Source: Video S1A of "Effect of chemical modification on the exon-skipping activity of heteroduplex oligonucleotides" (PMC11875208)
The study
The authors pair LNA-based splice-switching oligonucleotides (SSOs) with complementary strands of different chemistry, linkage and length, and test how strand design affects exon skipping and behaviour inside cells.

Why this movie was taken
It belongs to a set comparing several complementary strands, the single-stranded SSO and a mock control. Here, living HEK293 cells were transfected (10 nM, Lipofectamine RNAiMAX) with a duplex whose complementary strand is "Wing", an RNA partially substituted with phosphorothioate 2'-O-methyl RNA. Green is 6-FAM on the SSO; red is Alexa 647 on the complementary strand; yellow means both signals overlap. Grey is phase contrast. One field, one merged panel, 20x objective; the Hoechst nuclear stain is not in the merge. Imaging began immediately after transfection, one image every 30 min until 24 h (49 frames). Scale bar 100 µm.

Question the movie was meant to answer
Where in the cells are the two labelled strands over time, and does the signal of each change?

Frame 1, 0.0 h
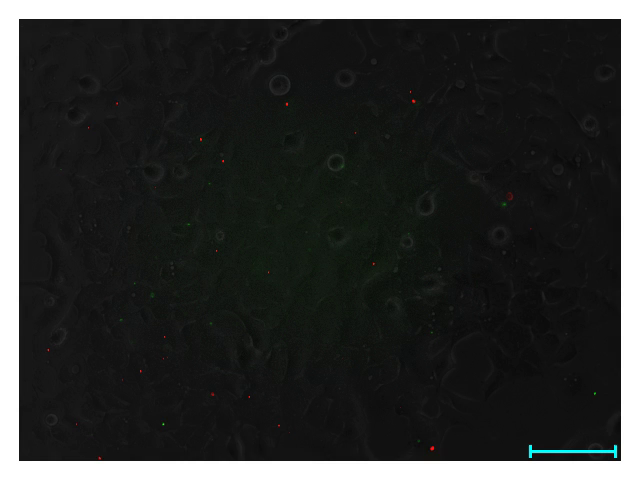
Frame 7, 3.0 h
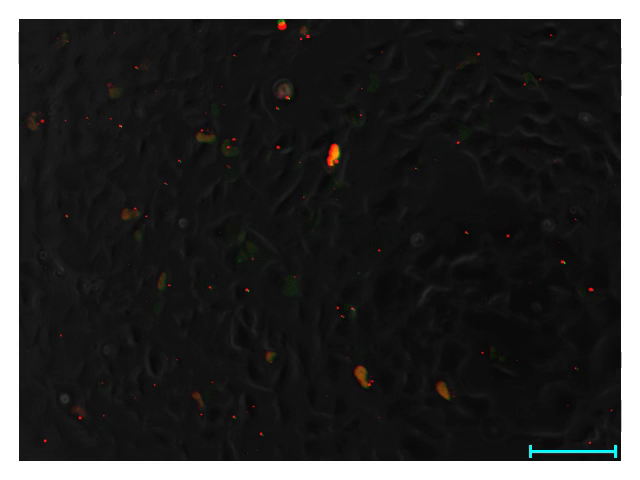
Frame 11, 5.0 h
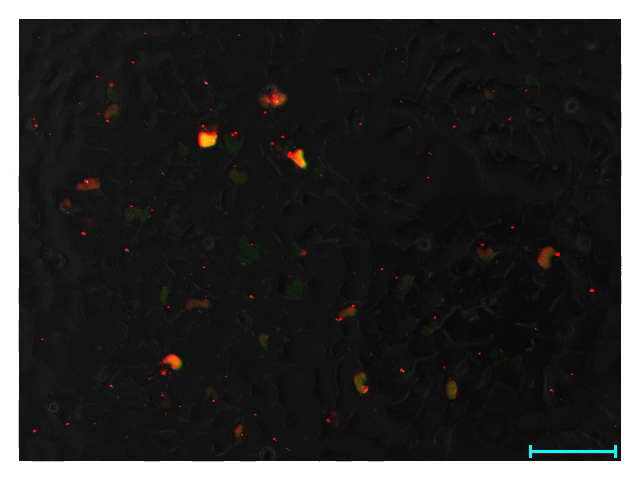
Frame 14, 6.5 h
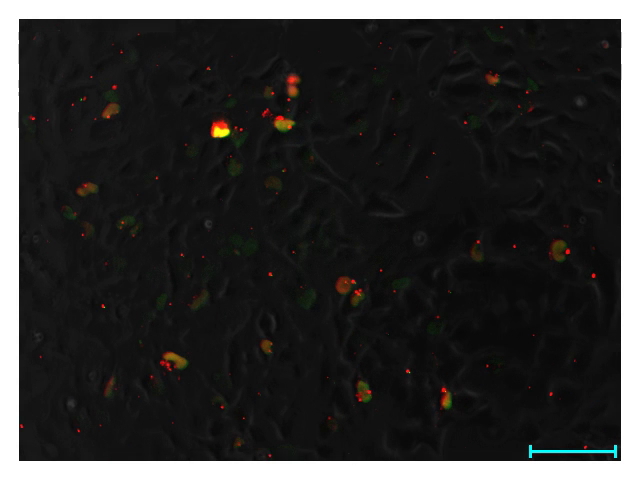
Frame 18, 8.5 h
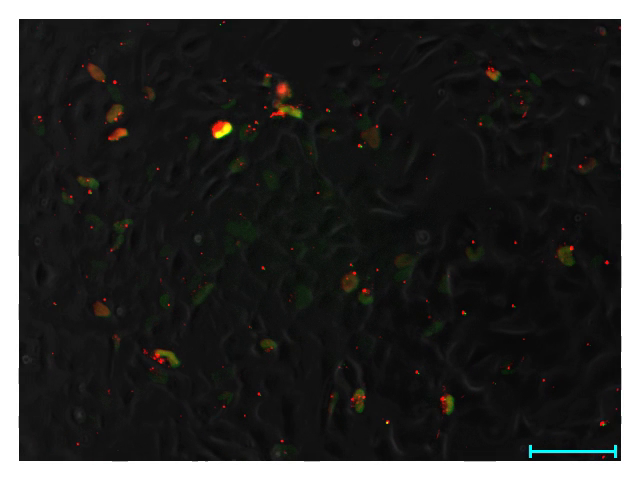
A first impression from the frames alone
One particle may be followed from capture on a rounded cell, through a gain of 6-FAM signal, to rupture about 2.5 h later. Seen: a large punctum showing almost only Alexa 647 sits on the edge of a rounded cell at 0.5 and 1.0 h. By 2.0 h the cell at almost the same place has spread, and it carries compact spots, at least one now with 6-FAM too. By 3.0 h a bright double-labelled body fills there. Inference: this is one lipid particle that is internalised, loosens or leaves an acidic state so that 6-FAM is unmasked, and then ruptures. Known: 6-FAM dims at low pH and when packed. The notes describe the burst but not this earlier history. Cell and particle identity across the spreading step is probable, not certain.

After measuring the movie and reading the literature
Green "switch-on" is a field-wide imaging fault
A red particle on a round cell appears to gain green label before the cell fills with both colours, but 9 of 16 other red spots and all 4 other already-filled red bodies that could be followed gained green in the same half hour, so the change most likely reflects faulty early green images and not an event in that particle.

The first reader saw a red particle on a rounded cell gain green label and then, about 2.5 h after it first appeared, saw the cell fill with both labels. They proposed that 6-FAM was unmasked inside one particle before it ruptured. The tests that would settle this directly, raw channels, focus records, a pH-insensitive dye and a membrane-damage reporter, are not available.

The images in sequence are as described, for one particle. A saturated red spot on a round cell has no local green at 0.5 and 1.0 h. A red-and-green spot lies about 3 px away at 1.5 h, and a large double-labelled body fills the area at 3.0 h. With a 4-11% chance of another bright spot so close, the first steps probably follow one particle. Identity to the end is not shown: two spots touch at 2.0 h and total red is not conserved.

The colour change is not particular to it. Between 1.0 and 1.5 h, 10 of 17 matched red spots gain green, this one among them, 7 do not and none lose it. Seven failures are expected, since only about half of red spots are green-positive later. More telling, all 4 other red-filled bodies that could be followed gain green in that step, against 0 of 3, 1 of 10 and 0 of 14 in the neighbouring steps. Label already spread through a nucleus-like body should be neither packed in lipid nor in an acid vesicle (inference).

Three other duplex movies show the same one-way switch, but between frames 1 and 2: 21 of 22 spots and 11 of 11 bodies gain green, though two of those bodies have doubtful identity. mmc4 and the mock could not be tested at this step. I conclude that the early green images are faulty. A wrong focal plane is my leading guess, not a finding. The green haze does not mark the fault, because it returns in later frames where green structure is intact; exposure or processing remain possible.

The paper's separate experiment shows double-labelled spots and cells within the first hour, including some with Wing, although its Wing panel at 0 h also shows separate red and green dots. I found no mention of the particle history or of the fault in the passages read; Figures 3, 4, S2A-C and S3 were viewed.

What remains is a cell with captured lipoplexes later filling with both strands. Unmasking, release and nuclear transport have been filmed at 30-s intervals for RNAiMAX-delivered heteroduplexes (PMC7933600), and release bursts at 1-min intervals for siRNA (PMC4482072). Green:red comparisons should leave out frames 1-3 here and frame 1 of mmc3, mmc5 and mmc6.

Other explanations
1. De-acidification or loosening unmasks 6-FAM in this particle: about 0.03. For: about 3 px continuity. Against: the same step in 9 of 16 other spots and 4 of 4 other filled bodies.
2. A field-wide biological or chemical change (medium pH, lipoplex ageing): about 0.04. For: field-wide timing. Against: it occurs between 0 and 0.5 h in mmc3, mmc5, mmc6 but between 1.0 and 1.5 h here. Not excluded: wells differing in transfection or imaging start time.
3. A different, already green particle replaces the first at 1.0-1.5 h: about 0.1, compatible with the artefact. Additional particles by 2.0 h: about 0.5; two spots are seen. Against replacement: 0.04-0.11 chance of a neighbour within 15 px.
4. Green already present but below display threshold (the reader's own refuting condition): not separable from the best explanation; no local green can be recovered from the 8-bit merge.

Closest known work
PMC7933600 (Ono 2020; opened by passages), nearest. Same: heteroduplex with Lipofectamine RNAiMAX, two dyes on the two strands, live imaging; a vesicle suddenly gains the quenched dye's signal at strand separation, and release and nuclear transport follow almost at once. Differs: 30-s sampling, designed FRET pair, endosome markers, gapmer in Huh-7; unmasking nearly coincides with release, not 1-1.5 h before.
PMC4482072 (Hirsch 2015; opened by passages). Same: dual-labelled duplex lipoplexes, a large particle entering a cell that later shows a release, sometimes nuclear influx; the relation between particle and origin of release "could not be confirmed nor ruled out". Differs: siRNA, FRET, 1-min sampling.
PMC9968291, PMC12217163, PMC7156650: search abstracts only, not opened.
Left as new: nothing supported by this movie.

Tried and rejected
Stage drift: zero registered, test weak. Green as a shifted copy of red in frames 1-3: weak peaks, inconsistent offsets. Green taken from another time-point: each early green frame fits its own red frame best, weakly. Conserved signal as proof of one particle: fails. Central haze as a marker of the faulty frames: rejected, it recurs in good frames. Positive control: the spot test finds green in 42-58% of red puncta from 1.5 to 6 h.

